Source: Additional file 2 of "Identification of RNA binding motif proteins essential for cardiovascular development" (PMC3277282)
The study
The authors lower rbm24a or rbm24b in zebrafish embryos by injecting morpholino antisense oligonucleotides at the 1-2 cell stage, and examine the heart and blood vessels over the following days.

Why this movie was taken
It is the uninjected control at 48 hours post fertilization (hpf), for comparison with movies of morpholino-injected embryos; the series also covers 72 and 96 hpf. One live embryo is filmed from the side (lateral). The image is greyscale, a single panel, with no fluorescent marker described and no labels. The paper maintains AB strain fish; the strain is not stated for this movie. The file has 15 frames; frame interval, playback speed and scale are not given, so beats per minute cannot be worked out from it. The treatment is taken from the file number and caption; nothing printed in the frames confirms it.

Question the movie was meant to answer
What are the shape and the beating of the heart in an uninjected embryo at 48 hpf?

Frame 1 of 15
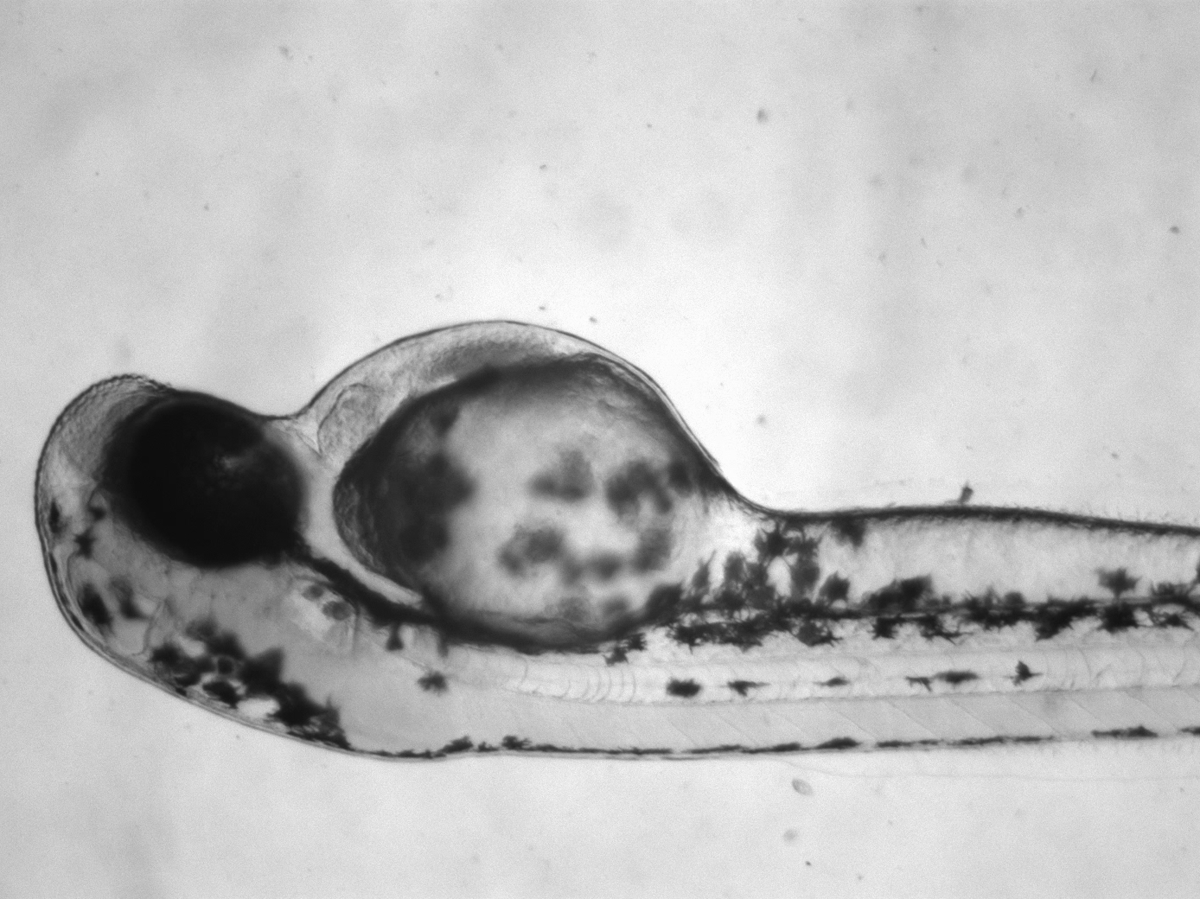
This is a living zebrafish embryo at 48 hpf, lying on its side with its belly uppermost, and its heart sits in the pericardial cavity between the eye and the front of the yolk. By this age in zebrafish, the linear heart tube has normally looped into an atrium and a ventricle. Blood draining over the yolk enters the atrium, passes the atrioventricular canal, and is ejected by the ventricle toward the gill arches and aorta. Pacemaker cells at the inflow start each beat, and calcium-triggered sarcomere shortening in the myocardium drives it.

Rbm24 proteins bind RNA, and the study asks whether losing them impairs heart and vessels; this uninjected embryo supplies the normal reference.

The embryo looks well developed, with a pigmented eye, an ear vesicle holding two otoliths, a straight trunk with notochord and segmented muscle, and spread, branched melanophores. In the pericardial cavity, a thin-walled, rounded chamber bulges beside the yolk, its wall outlined by tissue contrast alone. Its position nearest the head suggests the ventricle, with the atrium probably behind it toward the yolk, but their boundary is unclear. The pericardium is not obviously swollen. One frame cannot show contraction or its phase, so the beat remains to be tested.

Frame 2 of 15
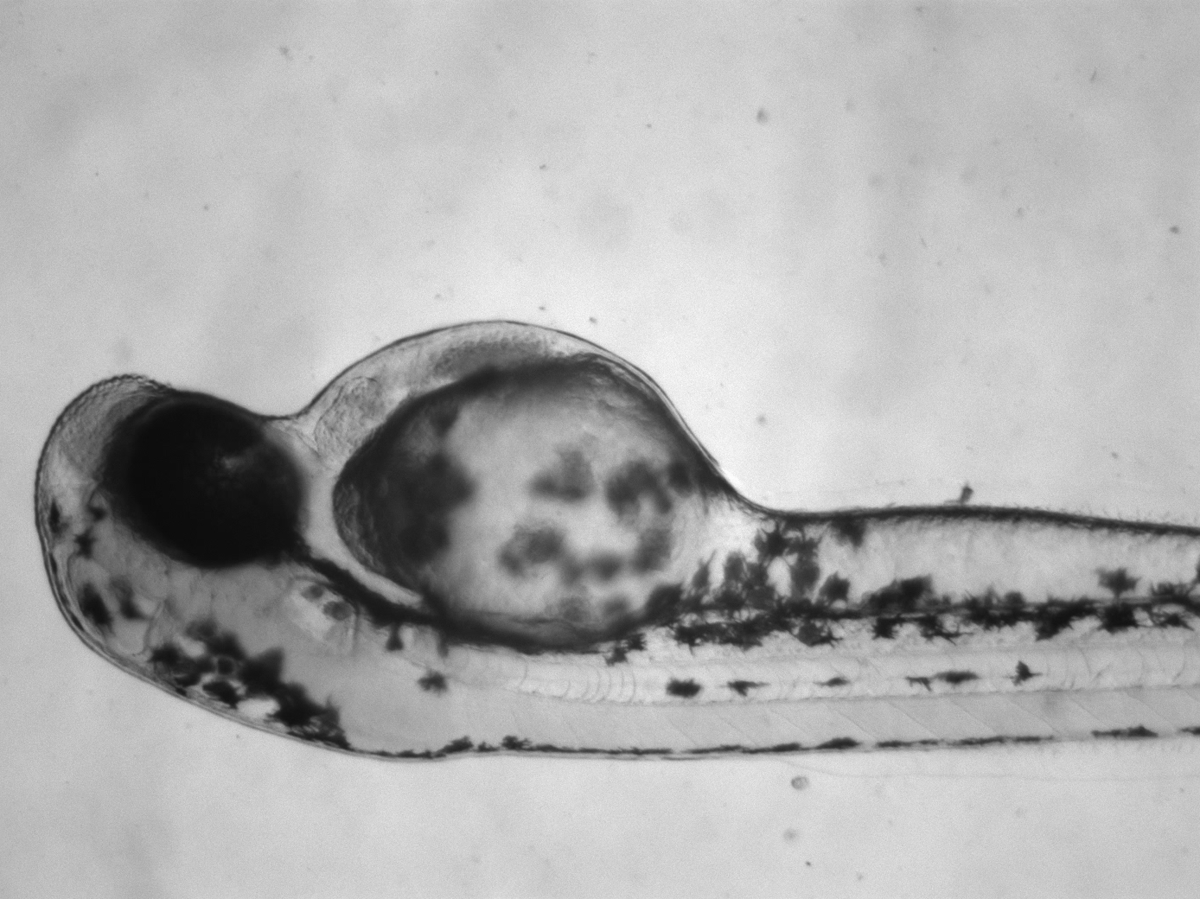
The heart is moving on its own: the wall of the chamber nearest the head has shifted outward, while the eye, otoliths and trunk have stayed put, so this is not the whole embryo moving. In frame 1 a clear wedge of pericardial fluid separated this chamber from the tissue behind the eye; now the chamber's head-facing side is fuller and presses into that gap, and its ventral side sits slightly closer to the body wall.

If this is the ventricle, the likeliest reading is filling: its muscle relaxes as calcium is cleared from the cytoplasm, and atrial blood stretches the compliant wall. The displacement is small, however, and a chamber pulled or rotated by its contracting neighbour could look similar. Neither the atrial boundary nor blood crossing the canal is resolved, so the phase remains provisional. The body wall over the chamber barely shifts, as expected if the chambers move within a fluid-filled sac.

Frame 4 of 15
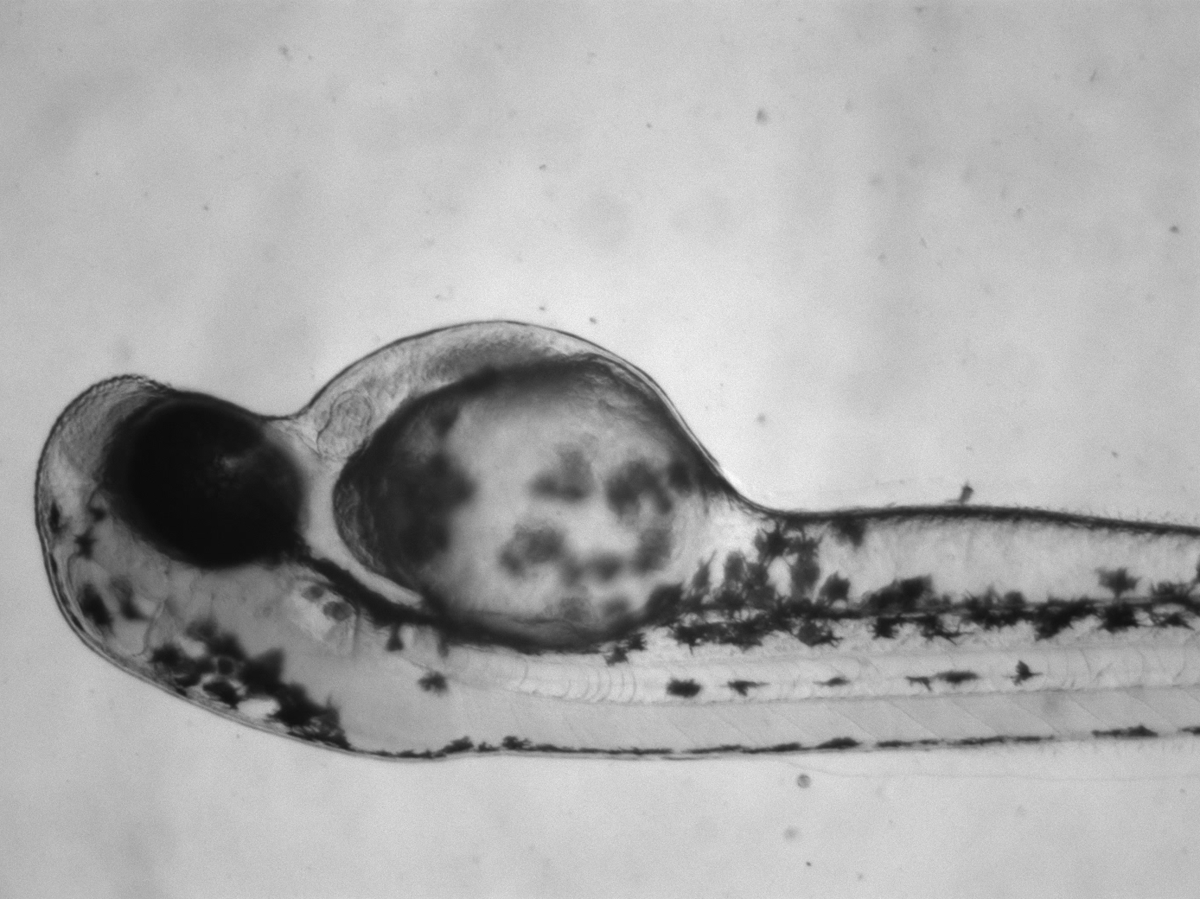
The ventricle first finishes filling and then contracts hard, which strengthens its identification and the reading of the previous outward shift as filling. In frame 3 its head-facing wall reaches furthest toward the tissue behind the eye, almost closing the fluid wedge, and its yolk-facing end becomes a sharp, rounded edge with a pale gap behind it. This is probably the end of diastole, with the atrium having just pushed its blood forward.

In frame 4 the chamber has become a compact oval. Its wall has withdrawn from the head, its ventral end has pulled in from the body wall, and its yolk-facing end has moved headward, around a distinct inner contour that is probably the edge of the narrowed lumen. Shrinkage from three sides fits shortening muscle, driven by calcium in the myocardium, better than a chamber merely pulled or rotated by its neighbour, though a side view cannot exclude some twist.

As the ventricle shrinks, grainy material fills the pale gap from the blood pool over the yolk. This is probably the atrium refilling, the alternation expected of sequential chambers, but the atrial wall is too faint to confirm it. Some could instead be backflow from the ventricle: at 48 hpf, before valves form, flow through the zebrafish canal reverses for part of each beat [PMC2773122]. Ejected blood is not resolved.

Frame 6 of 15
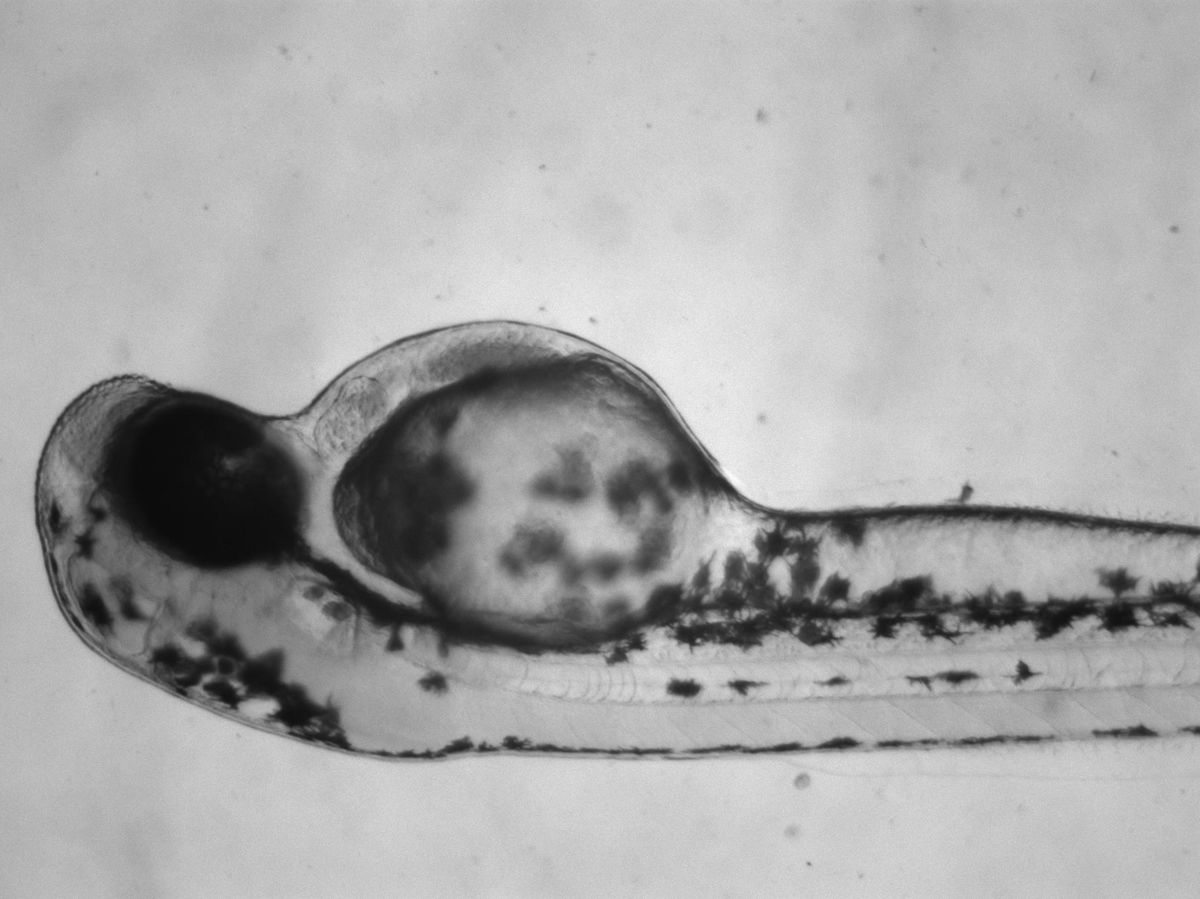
The ventricle has relaxed and is refilling, which completes the first full-to-contracted-to-full sequence in this movie. Its compact oval lengthens first, with the inner contour still visible. It then broadens into an elongated chamber whose head-facing wall again lies closer to the tissue behind the eye. The inner contour gives way to a grainy interior, as expected if blood cells re-enter the lumen and stretch the wall thin, though single cells cannot be followed through the canal.

Underneath, calcium is probably being pumped back into the sarcoplasmic reticulum and out of the cells, so cross-bridges release and atrial pressure can expand the soft wall. Grainy material still reaches the ventricle's yolk-facing end, where its edge is blurred and dark, so the atrium has probably not yet emptied as fully as it had by frame 3. The atrial wall remains too faint to be sure.

The return to the earlier shape supports a rhythmic beat rather than a one-off twitch. The body wall over the heart dips inward very slightly as the chamber fills, while the head and trunk stay still. Sparse sampling could hide intermediate phases, or even whole beats.

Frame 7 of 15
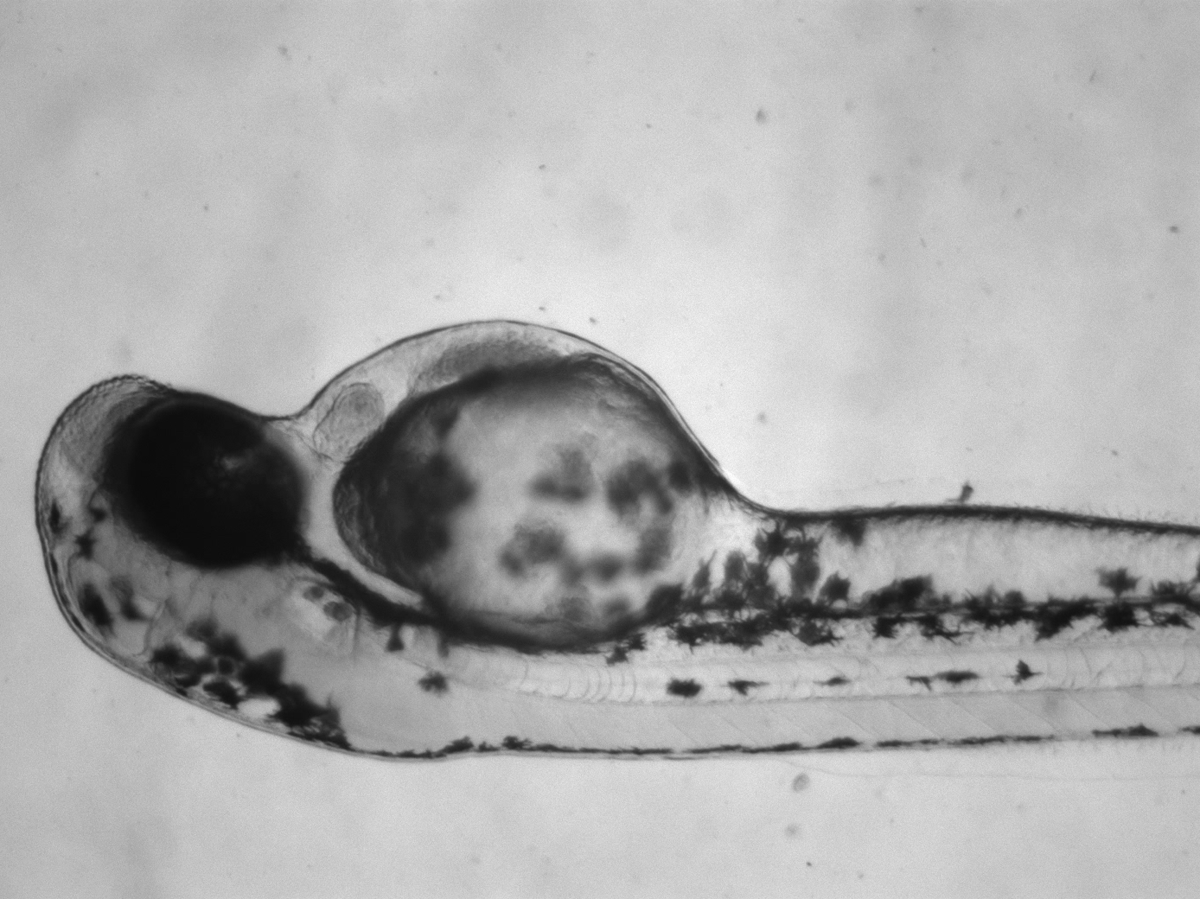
The ventricle has passed its fullest point and is probably starting to contract again, so the movie now shows the start of a second beat and the case for a repeating rhythm is stronger. The broad, grainy chamber of the previous frame has tightened into a smoother oval. Its ventral end has drawn in from the body wall, and an inner contour has returned, probably because the myocardium is thickening around the lumen. The head-facing wall has barely withdrawn, so this looks like an early phase of systole, with calcium rising in the muscle cells and cross-bridges re-forming.

Behind the ventricle, the grainy material that touched its blurred yolk-facing end is gone. A broad pale gap now separates a sharply outlined ventricle from the blood pool over the yolk, wider and clearer than the gap in frame 3. The likeliest reading is an atrium that has just emptied into the ventricle and has not yet refilled, the order expected when the beat travels from inflow to outflow. The far edge of the gap could be the blood front on the yolk rather than atrial wall, and flow through the canal is still unresolved.

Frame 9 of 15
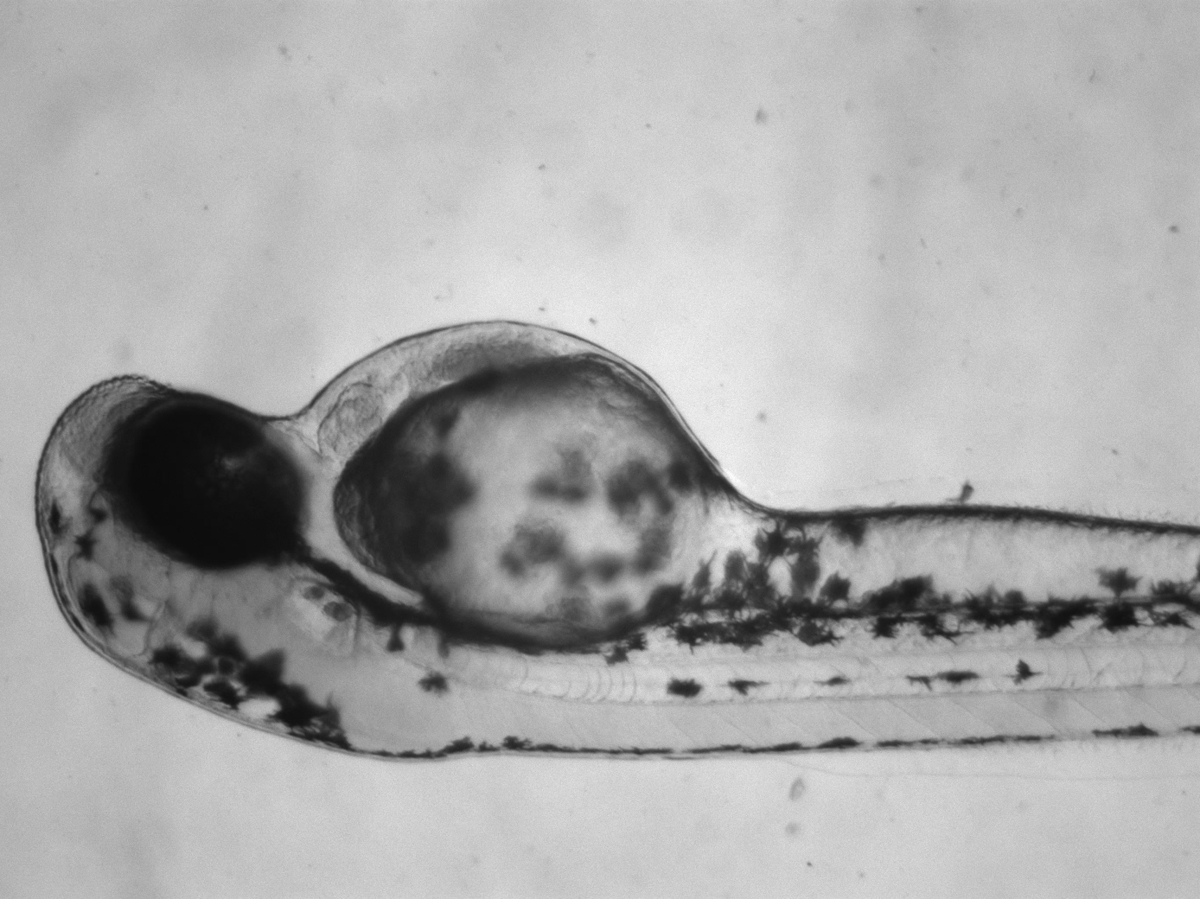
The ventricle finishes its second contraction and begins to relax. From the smooth oval of frame 7 it shrinks to its smallest profile of this beat, pulling away from the tissue behind the eye, then lengthens again with a looser, uneven outline. Its inner contour persists, so filling has probably only started: calcium is falling and cross-bridges are releasing, but the wall is not yet stretched.

As the ventricle shrinks, grainy material crosses the previously pale gap from the yolk's blood pool almost to the chamber, and it is still there as the ventricle lengthens. This is probably blood filling the atrium, partly drawn in as the contracting ventricle pulls on it, then waiting to enter the ventricle. The gap therefore empties before each contraction and fills during it, so the alternation of the two chambers is now better supported, though the atrial wall and the canal remain unresolved.

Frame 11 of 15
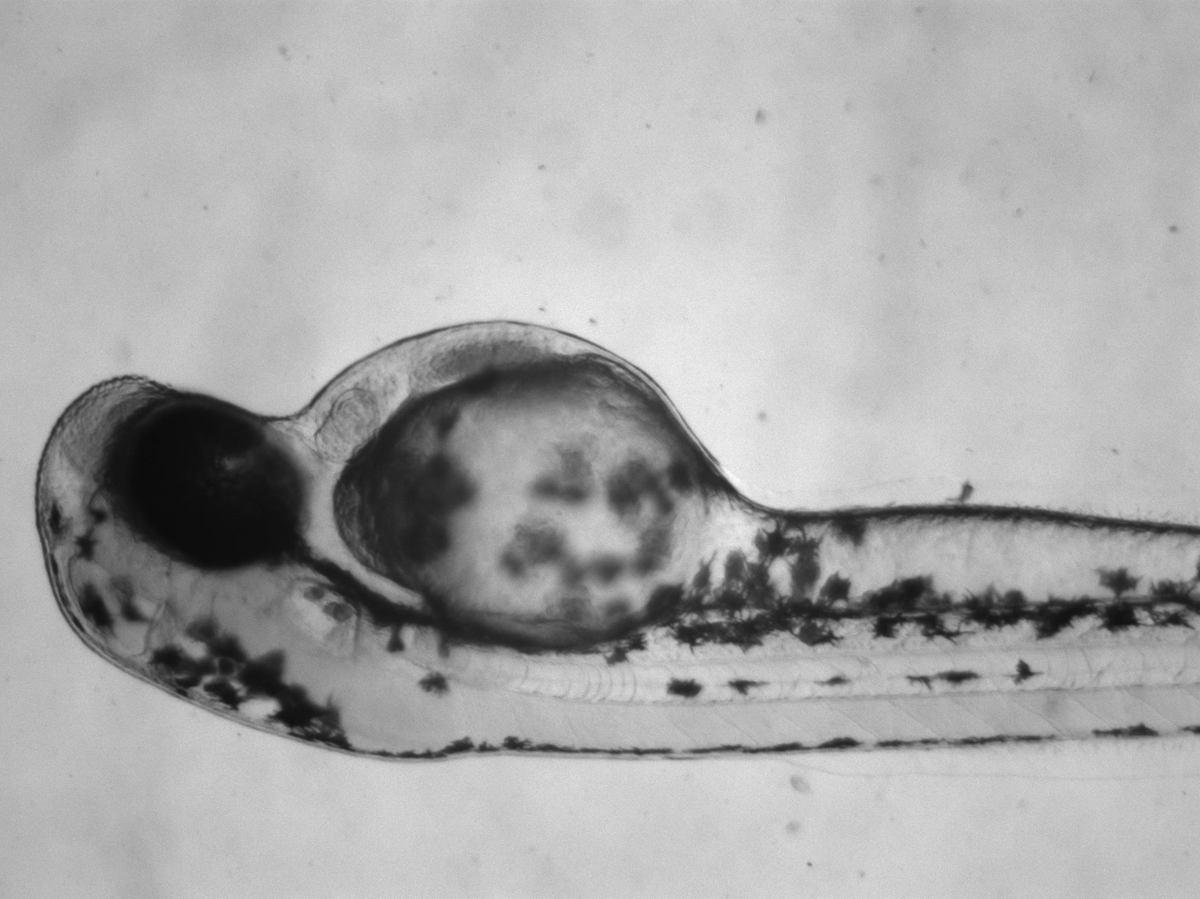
The ventricle completes its second refilling and is well into a third contraction. The loose, uneven chamber of frame 9 first broadens and grows grainy, its head-facing wall pressing toward the tissue behind the eye until it almost closes the fluid wedge, as in frame 3. It then tightens into a smoother, smaller oval. Its head-facing wall withdraws most of the way to its contracted position and its ventral end pulls in, so this is further into systole than frame 7: calcium has probably already risen in the muscle cells and shortened them around a lumen that still holds blood.

Grainy material still lies behind the ventricle at its fullest, then gives way to a paler gap once contraction starts, with some grains already reappearing in it. This fits blood leaving the atrium for the ventricle late in filling, with the next inflow beginning during systole, though the canal and the atrial wall remain unresolved.

The fullest profiles in frames 3 and 10 are two beats apart, which suggests a regular cycle of about three and a half frames, unless sparse sampling skips beats. The pericardium shows no swelling, and the heart keeps its form from beat to beat.

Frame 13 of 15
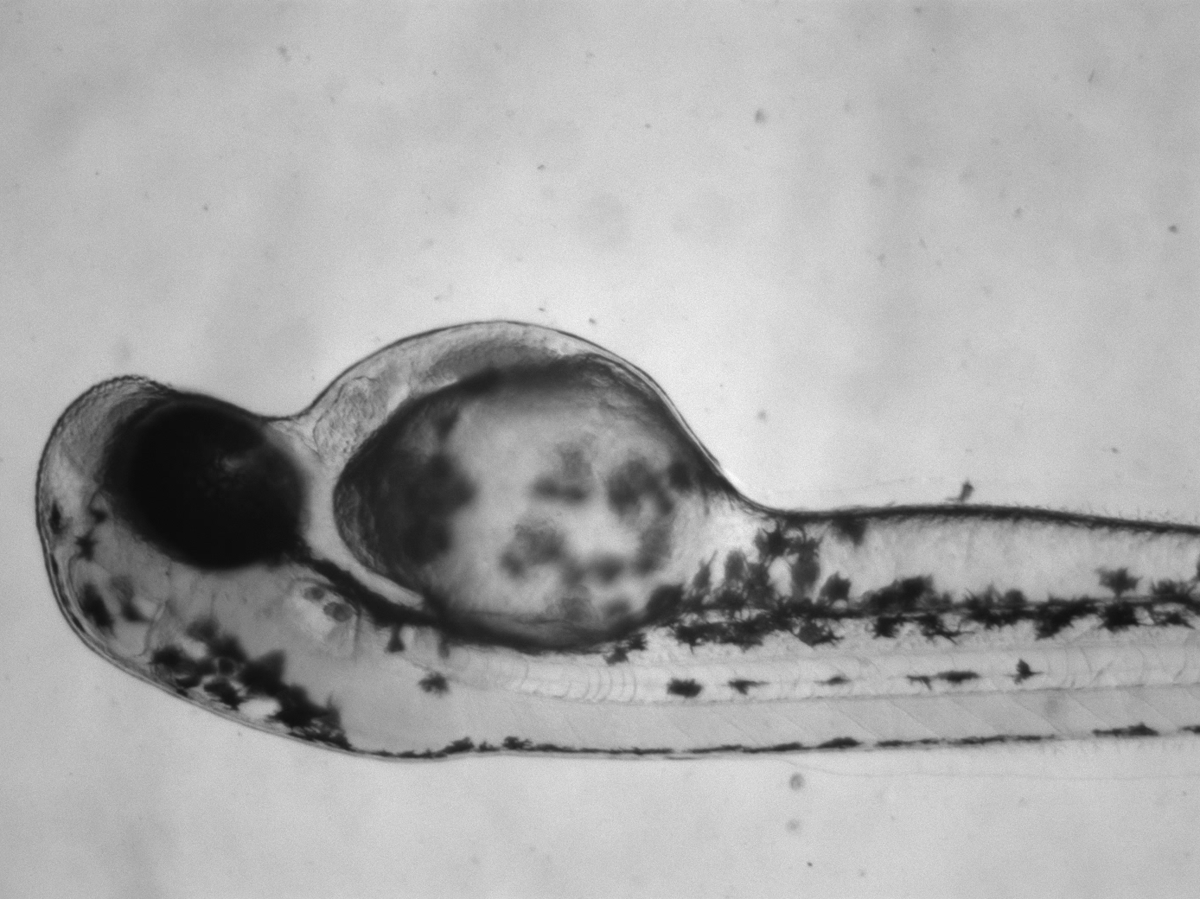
The third contraction passes its peak, probably between sampled frames, and the ventricle is refilling. By frame 12 it stands clear of the tissue behind the eye, with a wide wedge of pericardial fluid, but its lengthened outline resembles frames 1 and 5 more than the compact ovals of frames 4 and 8, so relaxation has probably already begun. By the current frame it is longer and broader, its interior is mottled, and its head-facing wall has moved back across that wedge. Probably calcium has fallen, cross-bridges have released, and incoming blood is stretching the wall.

Grainy material bridges the gap from the yolk's blood pool in frame 12 and darkens against the ventricle's blurred yolk-facing end as the chamber enlarges, as in frames 2 and 6. This fits blood that entered the atrium during systole now passing to the ventricle, a third instance of the inferred alternation, although the atrial wall and the canal are still unresolved.

Refilling looks further advanced than in frame 9, four frames earlier. A regular beat slightly shorter than four frames would produce this drift, without any change in beat interval.

